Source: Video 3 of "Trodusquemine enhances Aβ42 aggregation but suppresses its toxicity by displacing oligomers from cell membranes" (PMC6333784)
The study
The authors test how trodusquemine, an aminosterol, affects Aβ42 aggregation and toxicity in the test tube, in human neuroblastoma cells and in C. elegans that express human Aβ42 in body wall muscle ("AD worms"). Worm health is scored from body bends per minute, swimming speed and the fraction paralysed.

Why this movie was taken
It shows control worms (wild-type N2 strain, no Aβ42) kept without trodusquemine from the L4 larval stage and filmed at day 5 of adulthood. Companion movies show treated controls (20 µM) and AD worms without and with the drug. Many worms are seen in one wide field, as dark shapes on a pale background; there is no fluorescent marker. For the assay, worms were washed off their plates in M9 buffer and spread over a 9 cm plate without bacteria in 5 ml of liquid. The methods give recordings of 60 s at 20 frames per second; whether this 200-frame file keeps that rate is not stated. No scale bar or clock is given.

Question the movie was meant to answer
How do untreated control worms move in liquid at day 5 of adulthood, as a reference for the other groups?

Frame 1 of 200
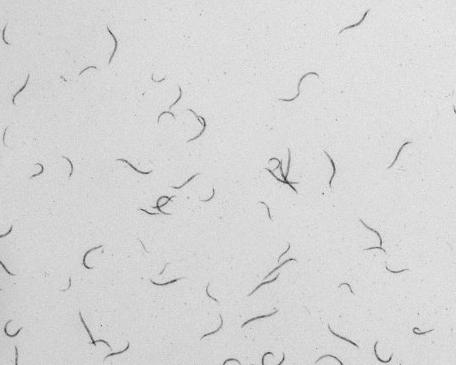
These are wild-type adult nematodes suspended in buffer, where body wall muscle drives swimming. Four longitudinal bands of muscle, two dorsal and two ventral, pull against a pressurised body and elastic cuticle. From other work, cholinergic motor neurons excite muscle on one side while GABAergic neurons relax the opposite side, and stretch feedback helps carry each bend from head to tail. In liquid this produces thrashing, typically one to two full cycles per second in healthy young adults, with the body alternating between C shapes of opposite curvature. The AD worms express Aβ42 in this same muscle, so these Aβ42-free, untreated animals set the reference for bend rate, speed and paralysis, including whatever decline five days of adulthood brings.

The worms are caught in many postures: deep C-shaped arcs, shallow S curves and nearly straight bodies. That spread is what unsynchronised swimmers sampled at different phases of the bend would give, and the tight arcs suggest muscle that can still bend the body strongly. One still cannot separate a straight worm in mid-stroke from a paralysed one. A few worms cross or tangle, which may hinder their strokes. Some are much shorter and thinner, possibly larval progeny rather than day 5 adults.

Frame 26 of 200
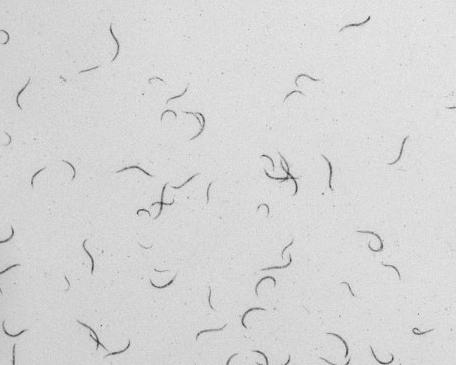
Body wall muscle is driving full bend cycles in most of these worms, so the varied postures seen earlier were largely phases of swimming. One worm near the lower centre deepens into a C, straightens, bends into the opposite C by about frames 13–18, and returns to its original curvature by frame 26. That is roughly one cycle per 20–25 frames, or about one per second if the file plays at 20 frames per second. Such reversals imply that dorsal and ventral muscle are still being activated in alternation. Several small, thin worms cycle at a similar or slightly faster pace.

Vigour is uneven: a worm left of centre needs most of the interval for one reversal. The nearly straight worm just above the small left-hand tangle holds its pose throughout, as does a hooked one near the lower right. They could be paralysed, dead or in a quiescent bout; this short window cannot tell which. Most thrashing worms move little from their starting places, so bend rate and swimming speed report different things.

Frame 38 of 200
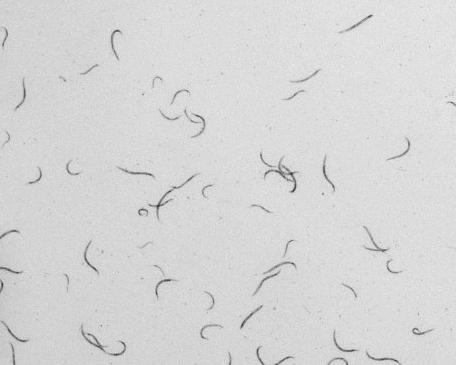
Body wall muscle keeps alternating between sides in smooth, continuous strokes. The adult at lower centre keeps its arc through frame 28, is nearly straight at 30 and is in the opposite arc by about 34, which then deepens until about 38; the bend builds and unwinds without a long hold. About 22 frames separate this switch from the matching one near frame 9, which fits the earlier estimate of 20–25 frames per cycle. The unbending probably reflects one side relaxing as the other contracts, helped by elastic recoil of the body and cuticle.

Bends also travel. In the S-shaped worm at the far right, the upper end curls first, by frame 30, and has begun the opposite bend by 38, as expected of a wave passed along the body, probably from the head, though the head is not resolved.

Not all strokes lie in the plane of view. Another adult near lower centre straightens by frame 31, but by 37 it looks about a third shorter and darker, so it has probably rolled and is bending toward or away from the viewer rather than resting. A small worm beside the left tangle tightens into a ring and holds it, suggesting sustained one-sided contraction. The two motionless worms still have not moved, but a quiescent bout remains possible.

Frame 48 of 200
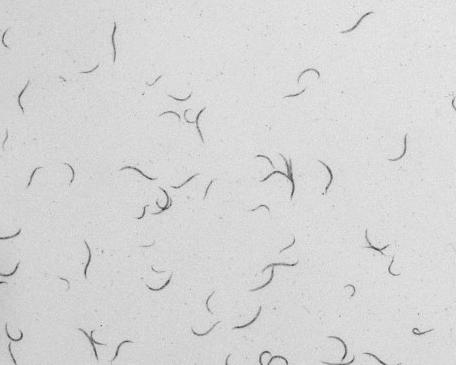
Control muscle can hold a bend and then release it. The small worm curled into a ring beside the left tangle stays closed through frame 41, begins opening by 43 and is S-shaped by 45, so its curl was not paralysis; it may be a brief lapse in alternating drive or the deep part of a slow stroke. The adult near lower centre that had looked straight is back to its full length by 41 and curves into an arc from about 43 to 47, as expected if it rolled back and its bends returned to the plane of view.

Other worms reverse through an S. In two lower-centre adults, one end takes the new curvature while the other still carries the old, so opposite sides are active at different body levels, as expected of a travelling bend.

The two halves of a cycle need not match. A small worm right of the left tangle bends one way for about 16 frames until near 41, then the other way for only about 6, passing mid-reversal again near 48. That makes a cycle of about 23 frames, no faster than the adults' 20–25, so drive to one side seems to outlast drive to the other in this animal.

The straight worm above the left tangle and the hooked one at lower right remain motionless.

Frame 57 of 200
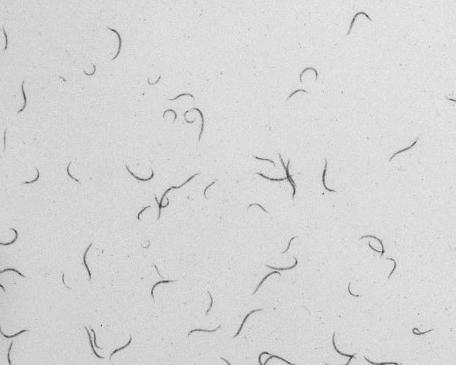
Body wall muscle continues its alternating strokes, and one adult now shows the travelling bend over two switches. The lower-centre adult goes from a C at frame 48 to nearly straight at 49–50. Its lower end curves the new way by 51, the whole body joins that arc by 53 and is deepest near 54, and by 57 the same end is turning back while the upper end keeps the old bend. One end leading twice supports a directional wave, probably from the head.

A small worm below the central tangle is arched at 48, reverses by 51–53 and regains its arch by 57. Because its opposite bend lasts only about 5 frames, this looks like a very fast cycle; timed between matching switches (near 32 and 50), it takes about 18 frames, only slightly faster than the adults. Like the small worm right of the left tangle, it dwells longer on one side, suggesting lopsided drive.

Crossing does not abolish bending: worms on the left of the central tangle still change curvature. The straight worm above the left tangle and the hooked one remain still, even as a neighbour swings against the straight one.

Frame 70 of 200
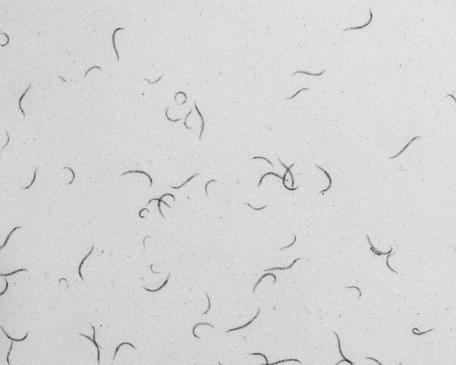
Body wall muscle in one adult-length worm, left of lower centre, completes a cycle in about 18 frames. It bows one way at frame 57, reaches the opposite arc by 61–63 and is bending the first way again by 70, with matching switches near 50 and 68. Its lower end turns first in both switches, again suggesting a directional wave. The earlier 20–25 frames per cycle is therefore not a general adult rate. A smaller worm above and to its left cycles in about 20 frames, so the smaller body does not have the faster rhythm here.

A slower adult to the upper left of the left tangle holds a U through about 61, straightens by 66 and is arched the other way by 70. Rates probably vary with neural drive, since body size alone does not order these worms.

The small worm beside the left tangle curls again by 61–63 and stays nearly closed, bent to the same side as in its earlier ring, so its one-sided contraction recurs and may be a habitual pause posture. The straight and hooked worms remain motionless, making paralysis or death more plausible but not certain.

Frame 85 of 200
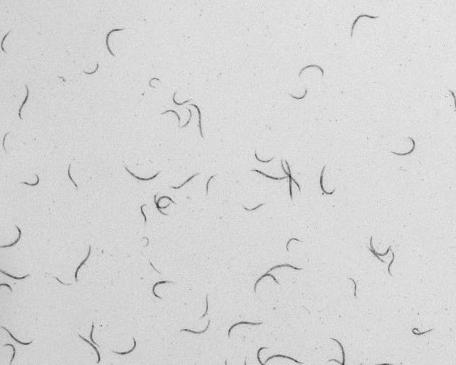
Some individuals repeat their rhythm while others drift, so each motor circuit seems to have a preferred but adjustable tempo. The small worm below the central tangle is the steadiest, making matching switches near frames 67 and 84, about 17 frames apart. The small worm right of the left tangle reverses by 80 and regains its first arc by 85; its switches near 66 and 83 make a cycle of about 18 frames, shorter than its earlier 23. The slower adult to the upper left of that tangle, in a U through about 61, is back in one by 83–85, so its cycle is roughly 24 frames.

The adult left of lower centre shows the wave: its lower end hooks across by 80 and swings back by 83–85, while the upper body follows late. Its neighbour to the right goes from a C at 70 through straight at 73 to the opposite C by about 77, and this bend keeps deepening through 85: a long stroke that is also an unusually deep one.

The curled small worm has uncurled by 73–75, so its muscle can release the contraction within a few frames. The straight and hooked worms still show no bending.

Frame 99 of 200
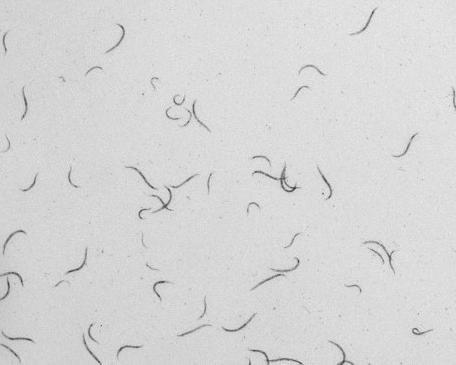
Body wall muscle continues to reverse the bends, at tempos that shift modestly within each worm. The small worm right of the left tangle bends the other way by frames 92–94 and is turning back by 99, a cycle of about 15 frames, faster again than before. The adult to the tangle's upper left goes from a U at 85 to an arch by 92, with its right end leading both that switch and the start of the next, consistent with a directional wave. A lower-centre adult stays arched through 94, passes through an S at 97 and is in the opposite arc by 99.

The small worm beside the tangle has curled again by 90, to the same side as before. Its curls now recur roughly every 28 frames, so what I called a pause posture may instead be the deep half of a slow, lopsided stroke.

The straight and hooked worms remain motionless. A tangled neighbour meets or overlaps the straight one's lower end without any visible response, modestly favouring paralysis or death over quiescence.

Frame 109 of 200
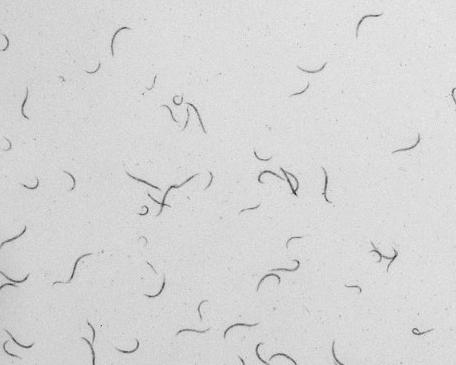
Dorsal and ventral muscle keep alternating, and the small worm beside the left tangle now shows that both of its sides work. It hooks one way at frame 99, passes through an S by 102–104 and curls tightly in the opposite sense by 107–109, so its curls are not simply repeated one-sided contractions. Because this curl is on the other side, it does not count against the 28-frame spacing of the earlier ones.

Other tempos persist: the small worm right of that tangle reverses by 109, about 16 frames after its last such switch, and the adult to the upper left regains its U by 104–106, about 20 frames after the previous one. A lower-centre adult holds a deep U through 104, then switches by 109, its left end leading, which again fits a travelling bend.

Not every held posture involves a straight body. A ring-shaped worm above centre and a hooked adult near lower centre barely change, suggesting a pause, sustained contraction or immobility. The straight and hooked worms remain still.

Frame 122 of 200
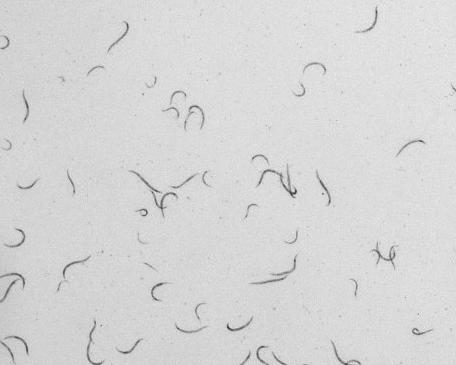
Held bends are still resolving into full strokes: the ring-shaped worm above centre, which barely changed before, opens by frame 113, straightens around 115 and is arched the opposite way by 118–122. That rules out paralysis for this animal; its ring was a pause or the deep phase of a slow stroke. The hooked adult near lower centre also starts to release, its curled end unrolling from about 118 to 122. The small worm beside the left tangle closes into a full ring by 113, holds it through 120 and starts to open by 122, so its curls vary in duration.

A small worm far to the left of that tangle goes from bowl to arch by 115 and back by 122. The arch lasts only about 7 frames, against about 15 for the bowl before it, so its 22-frame cycle is strongly lopsided. The slower adult at the tangle's upper left only arches and returns to nearly straight. In the S-shaped adult at lower left, the lower end leads both changes, again suggesting a travelling bend.

The straight worm stays still even after a tangled neighbour draws away, so entanglement alone is unlikely to be restraining it. The lower-right hooked worm also stays fixed.

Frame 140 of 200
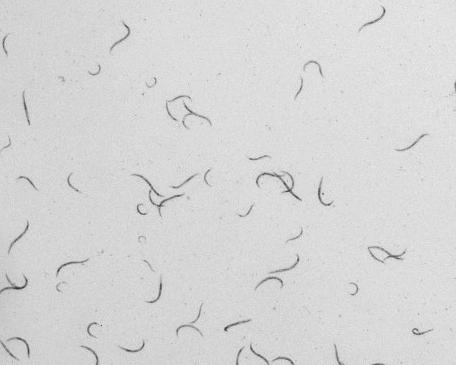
Neural drive to body wall muscle varies within one animal, not just between animals. The small worm far left of the left tangle, whose last arch took only about 7 frames, now bends the other way for about 19, deepening its U until about frame 131 and becoming an arch only by 140. Each worm's tempo is therefore loose. The small worm right of the tangle reverses by 131 and regains its arc by 137–140, about 18 frames per cycle.

A C-shaped adult left of lower centre holds through 130, turns its lower end outward by 132–133 and is bent the opposite way by 140, so its C was a prolonged one-sided contraction followed by release. The hooked adult near lower centre, a different worm that had barely changed earlier, also lets go: it passes through an S near 125–130, briefly takes the other curvature along part of its body and starts to hook again by 140. That argues against paralysis in both. In the far-right adult, the upper end leads the switch by 128 and the next by 140, again consistent with a travelling bend.

The straight worm and the lower-right hooked worm remain motionless.

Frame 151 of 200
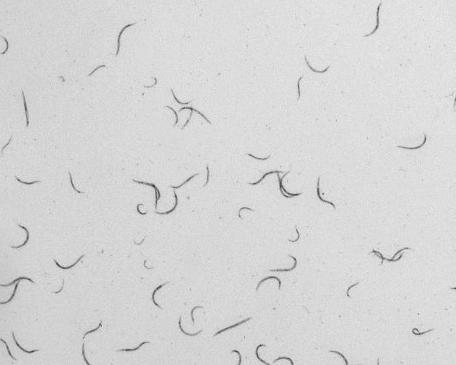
Body wall muscle in several worms now passes a switch along the body in a clear sequence. The adult below and left of the left tangle is arched at frame 142; its left end lifts into the new bend by 147 while the right end keeps the old one, and most of the body forms a bowl by 149–151. An adult to its right keeps its arc through 142, is almost straight at 145 and is oppositely bent by 149. These switches again fit a bend that travels along the body within a few frames.

The small worm far left of the tangle keeps its arch through 147, then becomes a bowl by 151, about 20 frames after its previous deep U, supporting variable tempo within one animal.

The small worm beside the tangle holds an open C throughout, which could be a pause. An adult near lower centre looks short and dark to about 142 and straight from 144, so it may have rolled and be bending toward or away from the viewer rather than resting. A straight-looking worm at upper left also changes its apparent length and the set of its lower end, so it is moving. The straight worm above the tangle and the lower-right hooked worm remain motionless.

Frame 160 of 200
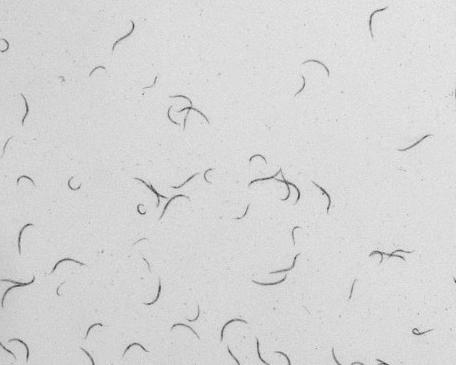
Body wall muscle bends an adult that had looked inactive: the lower-centre worm straight since frame 144 begins to curve by 153 and forms a deep arch by 157–160. Its straightness was either a brief lapse in alternating drive or a spell of bending out of the plane of view; the foreshortening just before it favours at least some rolling. The straight-looking worm at upper left also bows from about 153, confirming that it can bend.

Other worms complete strokes. The adult below and left of the left tangle goes from a bowl at 151 through an S to an arch by 157, about 15 frames after its arch at 142. In an upper-right adult, the right end drops first while the left keeps the old bend, and the body is arched by 159, again fitting a travelling wave.

An adult in the left tangle switches from a bowl through an S to an arch by 159, so contact does not prevent reversal. The straight worm above that tangle and the lower-right hooked worm still do not bend.

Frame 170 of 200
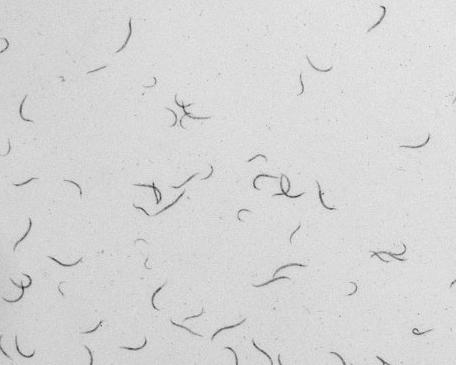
Dorsal and ventral muscle continue to trade activity, and the lower-centre adult that was arched at 160, the one that had looked straight earlier, is now stroking briskly. Its left end turns first, an S by 162–163 becomes a bowl by 165–167, and the same end is already bending back at 170. Whether or not it had truly paused, its muscle shows no sluggishness, as might be expected if the muscle had failed. The adult below and left of the left tangle swings from arch to bowl by 165–167, about 16 frames after its last bowl, so it keeps its tempo.

Two touching adults right of lower centre reverse the same way, right ends leading; the upper is arched by 167–168 and the right half of the lower has followed by 170. In other work, contact can synchronise crowded swimmers, but one stroke could be coincidence.

The curled small worm beside the tangle opens from 165 and is extended by 170. The straight worm above that tangle and the lower-right hooked worm remain fixed.

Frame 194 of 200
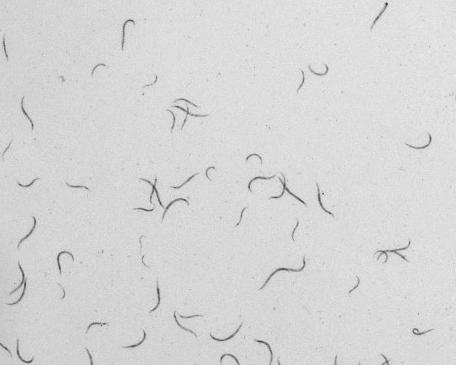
Motor tempo proves changeable even in the adult that had looked steadiest. The adult below and left of the left tangle reverses from bowl to arch by frame 178, deepens into a hook by 182–186 and is still bent that way at 194. The small worm right of that tangle keeps one curvature for about 21 frames, through 182, passes through an S at 186 and is oppositely curled by 190–194. I was therefore wrong to say that the adult keeps its tempo. Both lengthened one stroke, probably through sustained drive to one side, and the adult bent far more deeply as it did so, while the small worm's switch stayed quick. A C-shaped adult left of lower centre likewise holds through 186, then has reversed by 194.

In the two touching adults, the upper again leads, its right end curling by 178–180 before the lower forms its bowl by 183. By 190 the lower is leaving its bowl while the upper stays hooked, so any coupling is loose.

The straight worm above the left tangle and the lower-right hooked worm still show no bending, longer than any hold among the swimmers. Paralysis or death are possible, but in other work swimmers in liquid also rest, sometimes for minutes, in a sharply bent posture (PMC7478975), so quiescence remains open, especially for the hooked one.

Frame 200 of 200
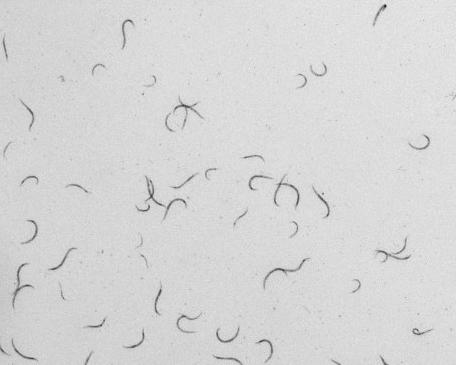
Body wall muscle is still switching sides across the field, and the prolonged bend in the adult below and left of the left tangle proves reversible: its hook opens to an S by frames 197–198 as the lower end bends the new way and the upper end keeps the old curvature. At the far left, another worm goes from bowl through S to arch by 199–200, right end first, and a worm in the upper tangle straightens at 195 and is oppositely bent by 197–198, deepening to 200. Among the clearly followed worms, long strokes switch as fast as short ones, about 26° of body bend per frame, but reach deeper bends. Bend depth and stroke length therefore seem to set tempo, rather than slow muscle.

As a reference, most of these Aβ42-free worms retain alternating bends at day 5. Individual averages of about 15–35 frames per cycle would mean about 34–80 cycles per minute, if playback is 20 frames per second. The straight worm above the left tangle and the lower-right hooked worm never visibly bent, so controls may not be entirely free of immobility, though this clip is too short to prove paralysis.

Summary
Body wall muscle bends each worm by contracting on one side while the other relaxes. From other work, cholinergic and GABAergic motor neurons drive this alternation, and stretch feedback helps carry each bend along the body. The mixed postures at frame 1 proved to be mostly phases of swimming: by frame 26 one adult had completed a full C-to-opposite-C cycle. In fifteen worms that could be followed, the average cycle ranged from about 15 to 35 frames, with a mean near 23. Many switches passed through an S, with one end leading (frames 49–57, 142–151, 197–200), as expected of a travelling wave.

Tempo varied between and within animals. Several worms bent longer to one side than the other, and some held a deep bend and then released it, including a ring-shaped worm (frames 95–122). One adult twice looked straight (frames 31–43 and 144–152), but it was foreshortened during or just before these spells, so it was probably bending partly out of the plane of view. Two swimmers lengthened one stroke markedly by frame 194. Most worms still bent at frame 200, but one straight worm above the left tangle and one hooked worm at lower right never visibly did.

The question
Untreated day-5 control worms mostly swim by vigorous, alternating, reversible bends, with uneven rates and occasional long holds; two remained motionless. The movie answers this clearly in kind but only partly in number. Frames 1–26, 49–70 and 113–122 show the reversals and recoveries. If playback is 20 frames per second, the cycles mean about 34–80 per minute, near 50 on average; counting each half-stroke as a bend would double that. Ten seconds cannot establish paralysis, no scale bar allows absolute speed, and tangles and out-of-plane bending hinder tracking. The clip cannot by itself show how Aβ42 or trodusquemine changes movement; that needs the companion movies. By the same test of stillness, the treated-control clip also has about two still worms and the untreated AD clip more than a dozen.

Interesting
1. Long strokes are deep strokes. Body bend changes at about 26° per frame through the switch whether the half-stroke is short or long, while longer half-strokes reach deeper bends (frames 70–103 and 170–200 are clear cases). This fits a model from crawling worms in which feedback switches the active muscle at a bend threshold (PMC8560089), so a variable threshold could set tempo. I am fairly sure of the pattern and unsure of the cause. Tracking curvature while imaging calcium in motor neurons and muscle would test it.

2. Two controls stayed immobile, the straight one even when a neighbour touched or overlapped it. They could be dead, paralysed or quiescent, which would affect the baseline for paralysis scoring; the hooked one resembles the sharply bent resting posture known from liquid (PMC7478975). I am sure they did not visibly bend, but not why. Longer recording, touch and optogenetic stimulation of muscle could separate these.

3. Worms about half the adult length swim among the adults. They may be progeny, which could bias average bend rate, but the bias would be modest: they averaged about 22 frames per cycle against 26 for adult-length worms, with wide overlap (fastest small worm 15, fastest adult 18). I am confident of the size difference and unsure of age. Size-gated tracking and age-synchronised sterile worms would test this.

